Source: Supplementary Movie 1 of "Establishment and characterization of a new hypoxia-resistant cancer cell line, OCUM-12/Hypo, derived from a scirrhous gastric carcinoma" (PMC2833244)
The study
The authors grew a human cell line, OCUM-12, from the ascites of a 58-year-old man with scirrhous gastric carcinoma. They kept OCUM-12 cells in 5% oxygen for 4 weeks and then in 1% oxygen for 6 weeks, and named the cells that grew OCUM-12/Hypo. They compare the two lines in culture and after implantation in the mouse stomach.

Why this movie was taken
It belongs to the basic description of the two lines in culture. The text assigns this movie to OCUM-12/Hypo and a companion movie to the parent OCUM-12. It is a single greyscale transmitted-light view of living cells in a dish, with no fluorescent marker. The paper says experiments with OCUM-12/Hypo were done at 1% oxygen, but does not state the oxygen level during filming. Frame interval, total duration and scale are not given, and no clock or scale bar is visible.

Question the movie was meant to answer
What do OCUM-12/Hypo cells look like in culture, and how, if at all, do their shape, position and contacts with neighbours change over time?

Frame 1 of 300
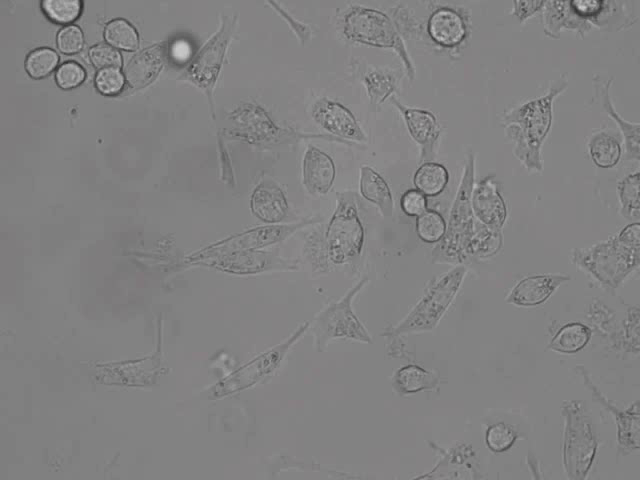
These are human scirrhous gastric carcinoma cells selected by long growth in low oxygen, and at the start most behave as separate individuals rather than as an epithelial sheet. In adherent carcinoma cells generally, actin-driven protrusion at the front, integrin adhesion to the dish and myosin contraction at the rear set shape and movement, while cadherin junctions hold neighbours together. When those junctions weaken, cells can scatter and take on a spindle form, as in epithelial–mesenchymal transition. The movie can show how stable shape and contact are, but not which molecules are responsible.

The population is mixed. Many cells are well spread and elongated, with tapered ends, long thin tails or thin ragged margins, which suggests a polarised, adherent, possibly migratory state; one frame cannot establish movement or its direction. Granules or vesicles fill many cell bodies. Other cells are round and sharply outlined, so thicker and weakly spread: a loose group in one corner and a chain of three beside a spread cluster. These could be poorly attached, preparing to divide, or dying. Contacts are patchy, with much of the dish bare, leaving room for cells to spread, move, and make or break contacts.

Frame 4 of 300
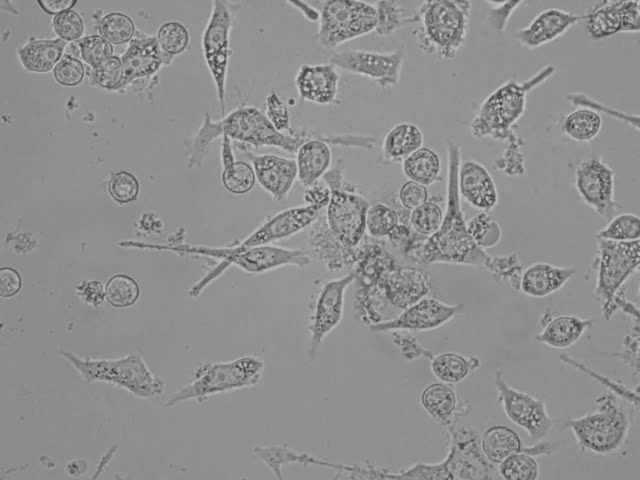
The cells have rearranged by frame 4, but frames 1–3 are one held image, so their stillness says nothing about the cells: the whole change falls between two recorded images an unstated time apart. Focus also changed between them, which explains much of the sharper look of granules and vacuoles and makes the size of this step hard to judge.

Recognisable neighbours show that this is still the same population. The paired spindle cells, which lay side by side, now cross with long, thin tails, consistent with protrusion and incomplete rear retraction. Cells in the centre have gathered into a closer, overlapping cluster, while the round group at the corner persists beside a spread cell. So contacts are loose and rearrangeable rather than lost. More round cells are visible, including some on dish that looked bare before; settling, migration, division, detachment or simply better focus could each contribute. Ragged, granular patches near several cells may be thin ruffling margins or shed material.

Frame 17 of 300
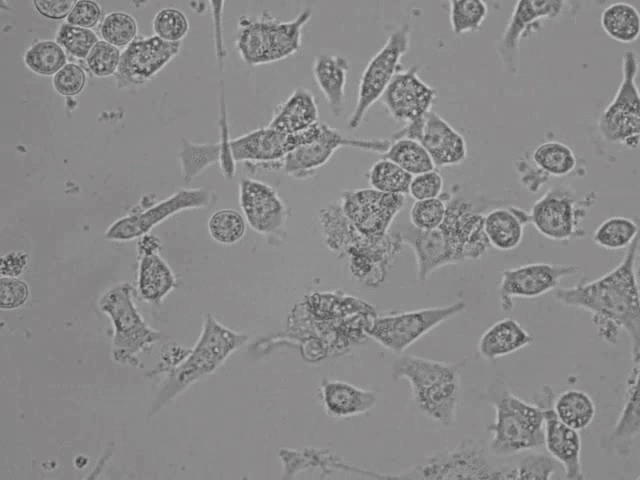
The cells crawl individually and repeatedly exchange neighbours, so this looks like active, mesenchymal-like motility with weak, short-lived contacts. Spindle and fan-shaped cells shift by a body length or more while the corner group of round cells barely moves, which argues against simple drift. The crossed pair has separated and lost its long tails, probably by myosin-driven rear retraction. At the upper edge, another body withdraws while its stretched process stays attached at the far end, so rear adhesion there has not released.

The large granular cell in the central cluster rounds up, then spreads again as an angular cell without visibly dividing, so rounding need not mean mitosis or death. Nearby round cells have joined into a short chain. A vesicle-filled mass has separated from the cluster with a spread cell still touching it; this could be a degenerating cell or debris being handled.

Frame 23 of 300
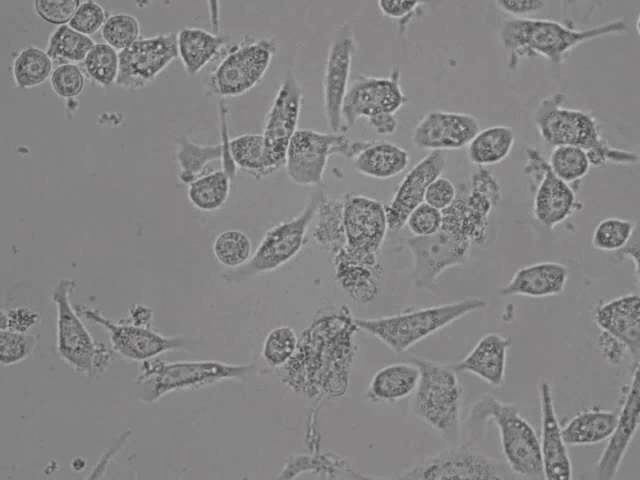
The cells switch between round and crawling forms in both directions, so rounding here is often a temporary, weakly spread state rather than death or division. One member of the central round chain elongates into a spindle while its two smaller neighbours stay round, and a round cell beside the corner group turns angular and settles against it. Meanwhile, a spindle cell left of the centre first shortens, then rounds up against a neighbour's thin margin. Actin protrusion and new integrin adhesions probably drive spreading, and adhesion loss with myosin contraction the reverse; in other cells, partial loss of substrate adhesion is enough to trigger actomyosin-dependent rounding outside mitosis (PMC10165398).

Contacts break and form as bodies move. The long process bridging two central cells thins, then withdraws to a ragged stub. The stretched process from the upper edge has thinned until its middle is hard to follow, partly because cells now lie across it, while its far end remains stuck; whether it has parted is unclear.

The vesicle-filled mass turns, swinging its tail, while a spindle cell stays attached and a rounded cell becomes distinct at its margin. Pulling by these cells could turn it; engulfment is not shown.

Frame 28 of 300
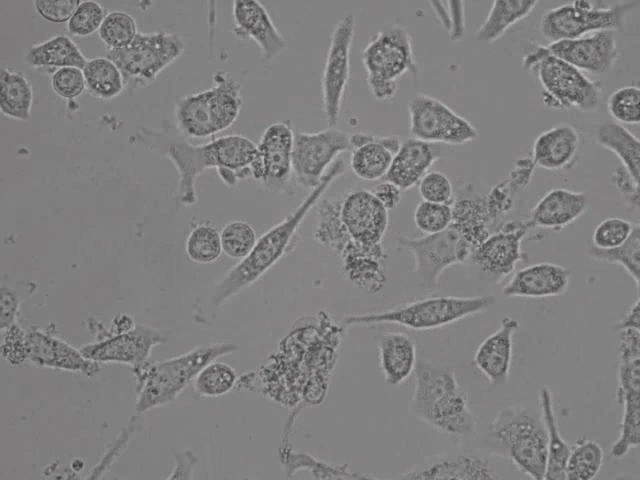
The cells keep exchanging neighbours by crawling, and contacts form and fail within the interval. The rounded cell below the upper central chain loses its stalk and settles beside another round cell; both were already separate, so this pair arose by meeting, not division. Beside them, the spindle cell stretches to touch the chain, probably through protrusion while its rear adhesions hold. The slender cell next to the small round doublet first lengthens, then contracts to a compact oval against a round neighbour, leaving a granular clump that may be shed from its tail.

The granular mass behind this doublet is drawn into strands toward a newly rounded cell, while another cell now touches it. This suggests sticky debris or remnants under traction, not uptake. The round cell beside the large vesicle-filled mass moves away to a crawling neighbour, so it was not being engulfed.

Even the corner group loses a round member as another spreads, so its earlier stillness was not permanent.

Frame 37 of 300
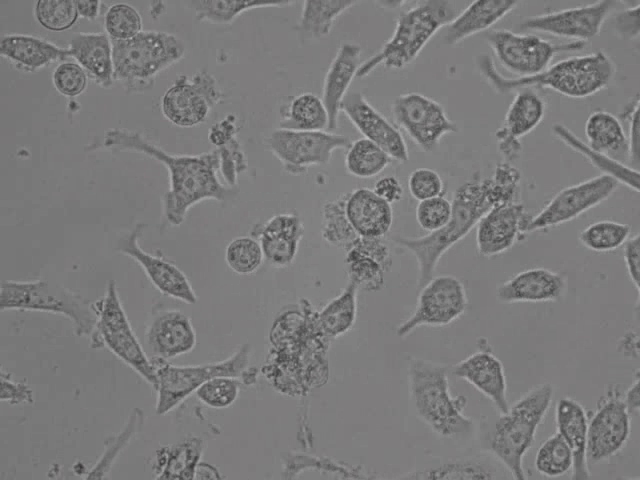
The cells keep cycling between compact and crawling states, and loss of contact does not commit them to either one. The spindle cell that had stretched to the central chain lets go, shortens and becomes almost round, probably as its adhesions release under myosin tension. Of the round pair beside it, one member turns angular and then crawls off as a tailed spindle while the other stays round. A vesicle-rich cell leaves the chain, spreads briefly, then settles against that remaining round cell, so a new pair again forms by meeting rather than division.

Among the granular strands, the attached cell rounds, moves away and breaks its connection, keeping a small clump. A spread cell beneath stretches through the material, which now lies bunched along its upper end, so traction may be gathering it. Another cell crawls to the large vesicle-filled mass and bridges it to nearby granular material; contact is clear, uptake is not.

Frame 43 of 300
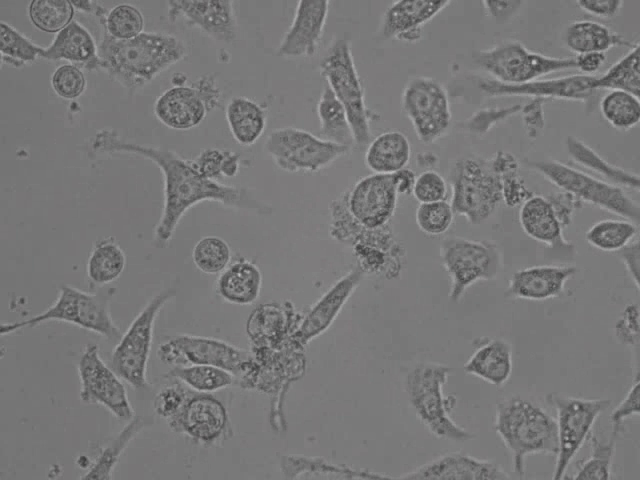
The cells keep moving by stretching, shortening and leaving remnants stuck to the dish, but not every contact is brief. Two rounded cells left of the central cluster travel about one cell diameter while still touching. One of them has kept the same smooth, round, unspread form since frame 7, so it may be a weakly attached or dead cell carried by its partner rather than a second migrating cell.

At the upper right, the rounded cell with a granular tail leaves that tail behind and appears to elongate into a spindle, end to end with a larger neighbour. A thin blade then remains where its free end had reached; it could be a severed remnant or a process still tethered too finely to see. Below, the spread cell beside the small round doublet loses its long tail and becomes broad and ragged, while its granular clump separates from it.

The branched cell at left gathers loose granular strands into a clump on its upper margin while extending a thin process on the other side. Rearward actin flow could move attached debris this way; uptake is not visible. The spindle bridging the vesicle-filled mass lengthens, so it keeps both contacts, probably under tension.

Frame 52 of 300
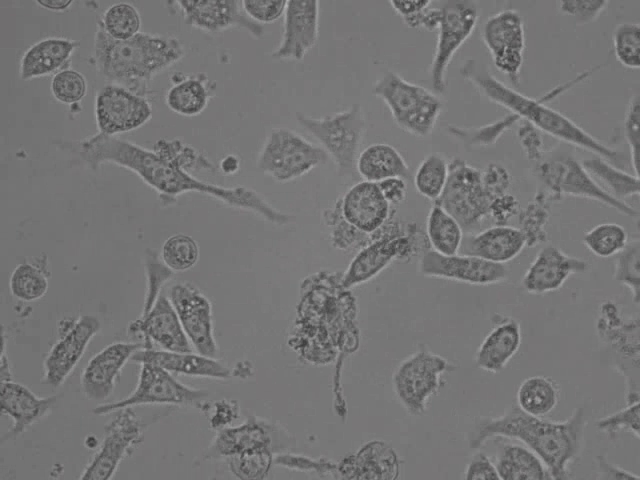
Traction by the crawling cells now visibly moves material. The spindle joined to the vesicle-filled mass shortens toward its upper contact. Once the two neighbours on the other side lose hold, the mass and its tail shift toward this cell. This fits the tension proposed earlier, probably from myosin contraction; uptake is still not seen.

The branched cell at left retracts its lower arm and lengthens along the remaining two, turning from three-pointed to bipolar while keeping its granular clump.

Below it, one member of the pair that had travelled together elongates, leaves its unchanged round partner and joins a loose, overlapping group, so that contact was reversible too. The small round doublet instead spreads into two tapered cells still joined at their tips; they could be sisters, but no division was seen.

At upper right, the spindle end to end with its neighbour compacts into a rounded cell, and a straight, thin strand now runs from it toward the blade left behind, passing across another spindle. The blade is therefore probably the far anchor of one long retraction process, still under tension.

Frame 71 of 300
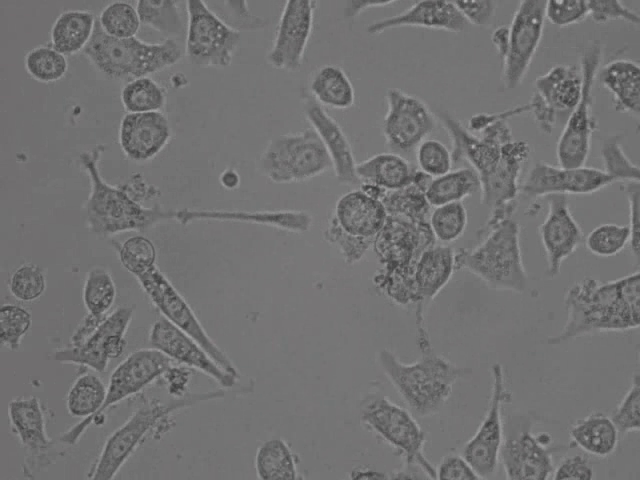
The crawling cells pull the vesicle-filled mass into the central cluster. Its bridging spindle shortens further, and the mass packs against several compact cells, while a ragged cell that crawled to its tail later comes away. Myosin tension through these contacts is the likely cause; uptake is still not seen.

At upper right, the long spindle collapses into a round cell at its upper end, leaving a thin retraction thread along its old axis, then probably crawls off. The strand it crossed parts first toward its upper end. Late in the interval the opposite, anchored blade gives way and recoils into a knob on a thread that still reaches granular material beside a cell. Both losses fit a tethered process under tension, as suggested earlier.

The clump-carrying cell at left draws its body into one end while its opposite arm thins but stays anchored. Below it, a spindle meets a round cell and keeps that contact while shifting and lengthening. Near the corner, a ragged cell becomes smoothly round and pairs with an arriving round cell, again by meeting, not division.

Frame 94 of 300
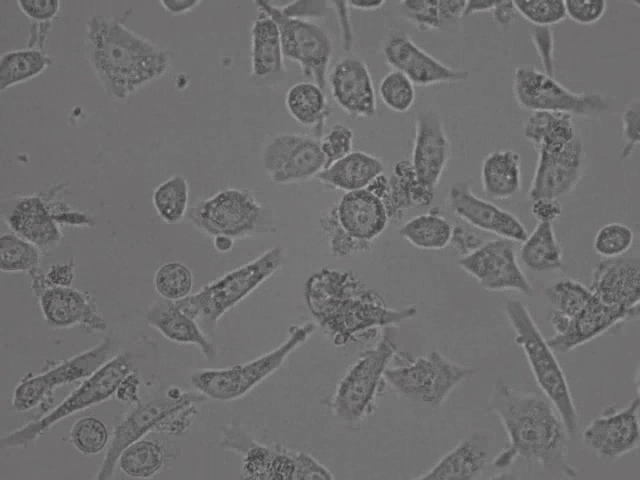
The central cluster comes apart as its compact cells crawl off separately, so close packing did not produce stable cohesion. The large rounded cell and the flat cell above it hold their places, which again rules out simple drift. The vesicle-filled mass breaks away, still joined to a tapered cell. A spindle below touches it through a thin process and then shortens away, so traction, possibly from both, could have freed it. Its departure as a discrete body gives no support for uptake.

At left, the clump-carrying cell's long arm thins while anchored, then its tip lets go and draws in over several successive images, leaving a compact body with a short stub. That is stepwise retraction rather than a single snap. The release comes as the larger cell of the upper-left pair reaches the anchor; this cell elongates, then becomes broad and ragged, and carries along a small round body that had stayed still until contact. Another round cell moves along the retracting arm.

Below, the spindle's contact with its round partner thins and breaks, though the two touch again later, so that adhesion is loose rather than lost. To the right, a granular clump bridges two cells, probably as sticky material.

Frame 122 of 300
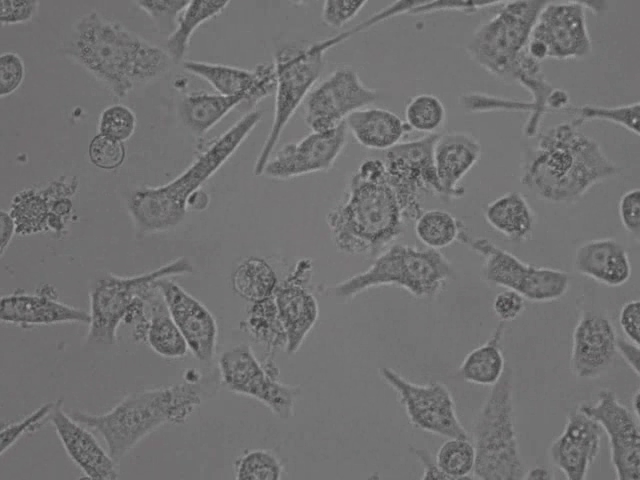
The cells continue switching between compact and crawling states, while one at left now appears to die. The clump-carrying cell that lost its long arm first rounds, then becomes a stationary cluster of knobs and granules. Unlike earlier reversible rounding, this resembles apoptotic blebbing and fragmentation, though no death marker confirms it. The large rounded central cell does the opposite: it flattens in place with a ragged margin and visible nucleus, without dividing.

The cell carrying the small round body goes from ragged to star-shaped to a long spindle, never losing its cargo, so this attachment outlasts several shape changes. Nearby, a vacuole-bearing round cell meets a pale, sharply outlined round body, and the two then travel together. The pale body is the partner of several earlier crawling cells and has not spread since frame 7, so it is probably carried.

At right, a cell spreads broadly until the granular clump once at its end lies over its centre. Rearward actin flow on the surface or uptake could explain this; transmitted light cannot separate them.

The vesicle-filled mass now looks composite, since it resolves into a pale round body, granular remnants and an attached cell that elongates.

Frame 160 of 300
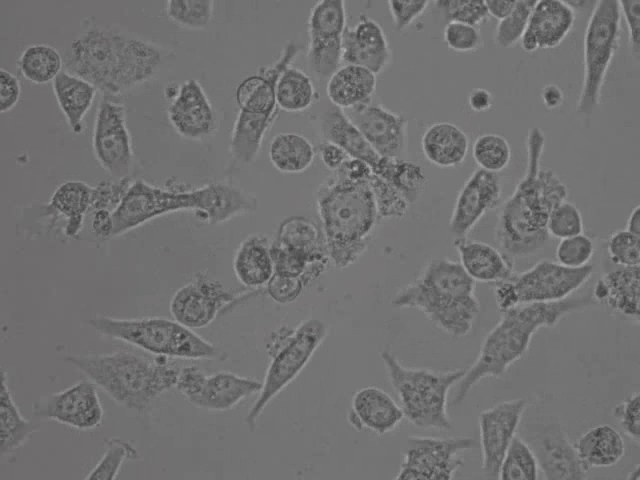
The cells keep crawling without assembling a sheet, and they increasingly handle remnants of other cells. At left, a ragged cell, probably the one carrying the small round body, reaches the knobbed remains and stretches into a spindle while touching them. The remains end up in separate clumps, which fits pulling through sticky contacts; clearance by uptake is not shown.

A cell also divides at right. A tapered cell draws up into a smooth round body against a neighbour, stays round for four successive images, then is replaced by two smaller touching round cells. This fits mitotic rounding and cytokinesis, though chromosomes are not clear.

A tailed cell meets the pale round body from the travelling pair. That body then moves along the tail's path and now overlies a spindle, still without spreading.

At upper right, a tapered process on a round cell shortens slowly, then gives way to a small dark ball that separates, probably membrane and cytoplasm collapsing once adhesion fails. To the right of centre, a round cell stays put beside its granular tether for most of the interval, then moves along it until it almost reaches its neighbour. The flat central cell stays anchored, ruling out drift.

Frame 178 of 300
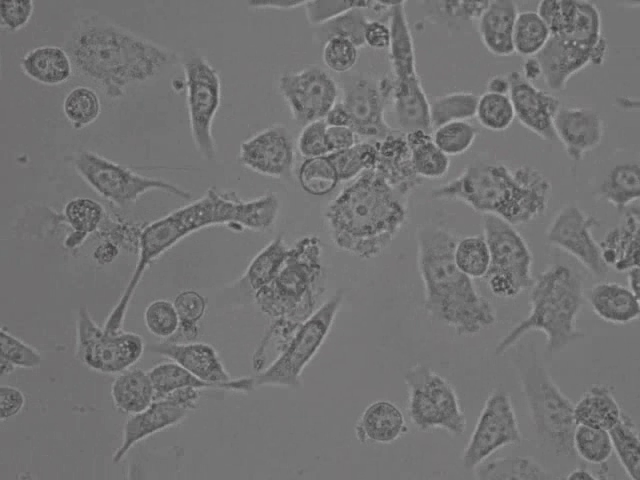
The population is dividing as well as migrating, and several cells divide in this interval. The large round cell right of the central cluster gives the clearest view: it stays put, shows a narrow bar across its middle that fits aligned chromosomes, and is then replaced by two smaller touching cells. That sequence fits mitotic rounding and cytokinesis, although its low-contrast chromosomes are not labelled. Three other round cells, one above the central cluster, one beside the pale body and one below the vesicle-filled mass, also give way to smaller round pairs, so they probably divided too. The two daughters seen at right in the last interval flatten and separate. At lower left, a broad, flat cell draws up into a large round one, probably entering mitosis.

At left, the spindle still carrying its small round body pulls back from the knobbed remains and extends a long, thin process to a cell below, while the remains stay behind. The pale round body travels with neighbouring cells into the central cluster without spreading, supporting passive transport. The vesicle-filled mass loosens into granular strands reaching the spindle below.

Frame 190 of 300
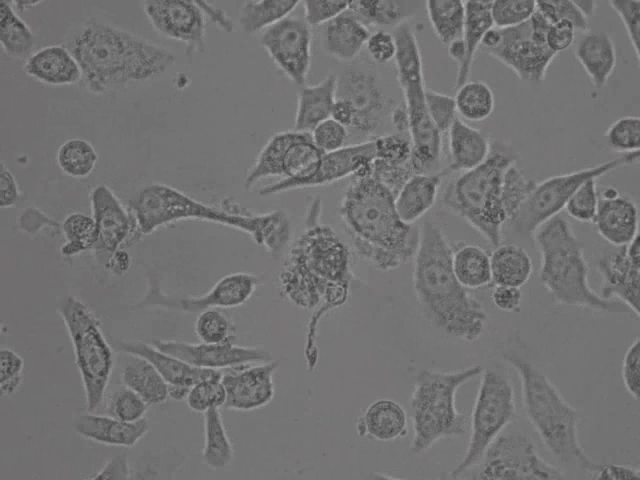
The cells shed attachments under tension and re-spread, and another one divides. At left, the spindle's long process holds until midway, then lets go of the cell below, shortens to a knobbed stub and is absorbed, as expected when tip adhesion fails and elastic and myosin tension draws it in. The freed neighbour elongates. At lower left, the large cell that had rounded from a flat form is replaced midway by two smaller touching round cells, so its rounding was mitotic.

The vesicle-filled mass loses both partners: the tapered cell at its side crawls off trailing a long tail, then the spindle below pulls on a thin strand and detaches, leaving the strand hanging. The mass does not crawl away itself, which supports reading it as mainly debris. The knobbed remains extend a thin, pale lobe, probably late membrane ballooning of a dead cell, while a crawling cell moves in against them.

Right of the cluster, the two daughters of the earlier division turn angular and draw apart. Further down, a spread cell rounds beside an already round neighbour, so this pair is not division; it may be entering mitosis or just loosening adhesion.

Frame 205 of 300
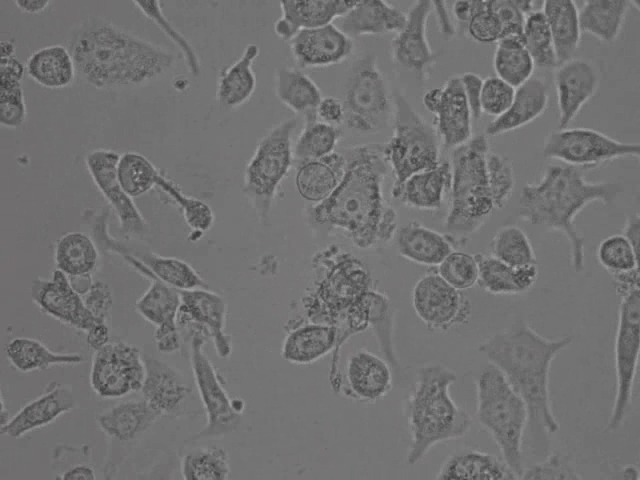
The cells keep dividing while they crawl. The right-hand member of the round pair right of the central cluster is replaced by two smaller touching cells late in the interval, and these quickly become angular as they re-spread. This fits mitotic rounding and cytokinesis, so the rounding seen earlier was probably entry into mitosis, at least in that cell. The broad cell beside it rounds abruptly midway but keeps a ragged rim and has not divided by the end.

Tension also outruns adhesion. The spindle above this pair thins its tail to a thread, which then disappears, leaving a compact cell with a dark knob. At left, the long spindle advances its fan-shaped front and then loses it, becoming a round, granular body joined by a beaded neck to a terminal knob. Failed front adhesions would do this, but beading and rounding together could also be an early step toward death. A pale lobe persists on the knobbed remains beside it.

A cell from the lower-left group crawls to the vesicle-filled mass while a rounded neighbour reaches its tail; uptake is not seen. The pale round body hardly moves as the spindle beneath withdraws, again suggesting a passive, probably dead, cell.

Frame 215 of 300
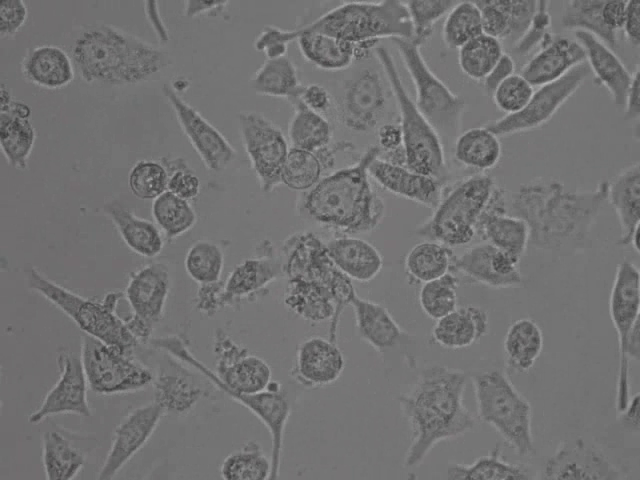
The cells keep converting between spread and round forms, and another division probably follows. The large ragged-rimmed round cell below the small round cell right of centre holds its place, then gives way late to two touching, smaller cells, one with granular material at its edge. This suggests mitotic rounding and cytokinesis, although no chromosomes or furrow are seen; its earlier rounding was then probably mitotic entry.

At left, the former long spindle does not recover: its neck shortens away, the terminal knob breaks into a grape-like clump, and the body beside it stays round and sharply outlined. This looks like the start of death rather than reversible rounding, though no marker confirms it. Nearer the flat upper-left cell, another rounded, knobby cell does elongate into a spindle.

At lower right, the broad spread cell first narrows into a compact body with a long tail, then becomes round; this could be retraction or mitotic entry. The right-hand spindle loses its process early but then travels left while remaining compact, so rounding need not stop movement. The vesicle-filled mass exchanges partners: one cell elongates and leaves as an oval cell arrives from the right. The departing cell later rounds with a granular clump, perhaps pulled from the mass.

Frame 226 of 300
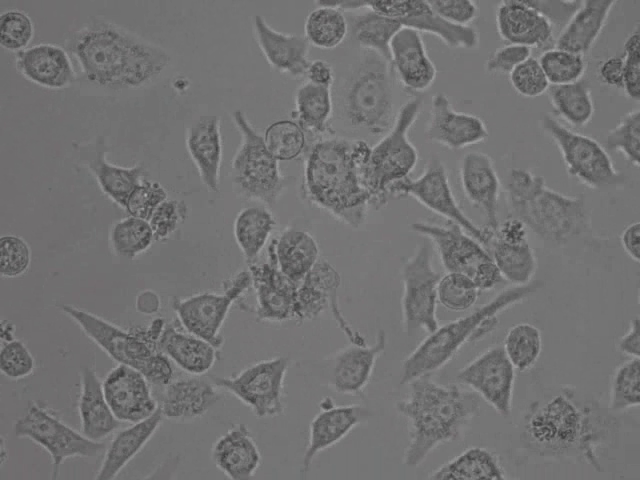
The probable daughters from the last division re-spread separately, which strengthens the mitotic reading. Right of the central cluster, the lower one becomes angular and then stretches into a long spindle, while its sister flattens later beside it. They reattach individually rather than forming a lasting joined pair. The round cell above them instead loses its tufted margin and becomes a smooth, pale, sharply outlined body against a granular neighbour. It may be detaching or swelling.

At left, the collapsed spindle now forms a vesicle-packed mass with its grape-like clump, and living cells settle against it, so its death looks increasingly likely. Below, a smooth pale disc comes clear of the older knobbed remains and lies free on the dish, probably a shed membrane bleb.

Two living spindles retract. The lower-left one loses its long process early and keeps a small knob as it crawls on. The upper-right one shortens late, moving away from its former rear attachment. Rear release under myosin tension would explain both.

The vesicle-filled mass has an oval cell rounding over it, a crawling cell against it and a third reaching it through a granule-covered process. Its freed tail dangles; uptake remains unproven.

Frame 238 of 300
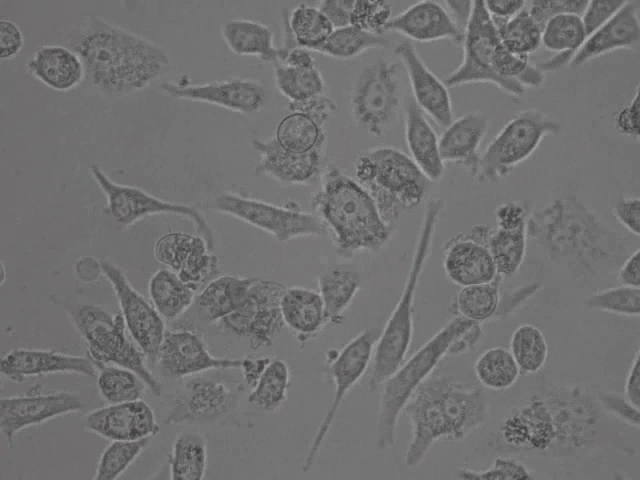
Cells keep cycling through traction, rounding and re-spreading, without building durable contacts. At right, a tapered cell pulls in both ends and becomes nearly round, then stretches into a spindle on a new axis without dividing, so this rounding looks motile. Below it, an angular cell rounds late beside an already round neighbour, a pair not made by division; mitotic entry is possible.

Rear anchorage is clearest in the lower spindle: its body crawls upward while its tail tip stays near its starting place, stretching the tail to a thread. Beside the large lower spindle, its probable sister lengthens greatly, whereas the spindle near the central cluster loses its long process and compacts, probably as tip adhesion fails.

The vesicle-filled mass loses its dangling tail and flattens as partners change. The cell with the granule-covered process leaves early; another reaches the mass from below, but uptake is not seen. At left, the remains of the collapsed long spindle swell a rounded, sharply edged membrane balloon, which makes recovery unlikely and fits late membrane swelling of a dying cell. The free smooth disc from the older remains shifts without changing shape, consistent with a loose bleb.

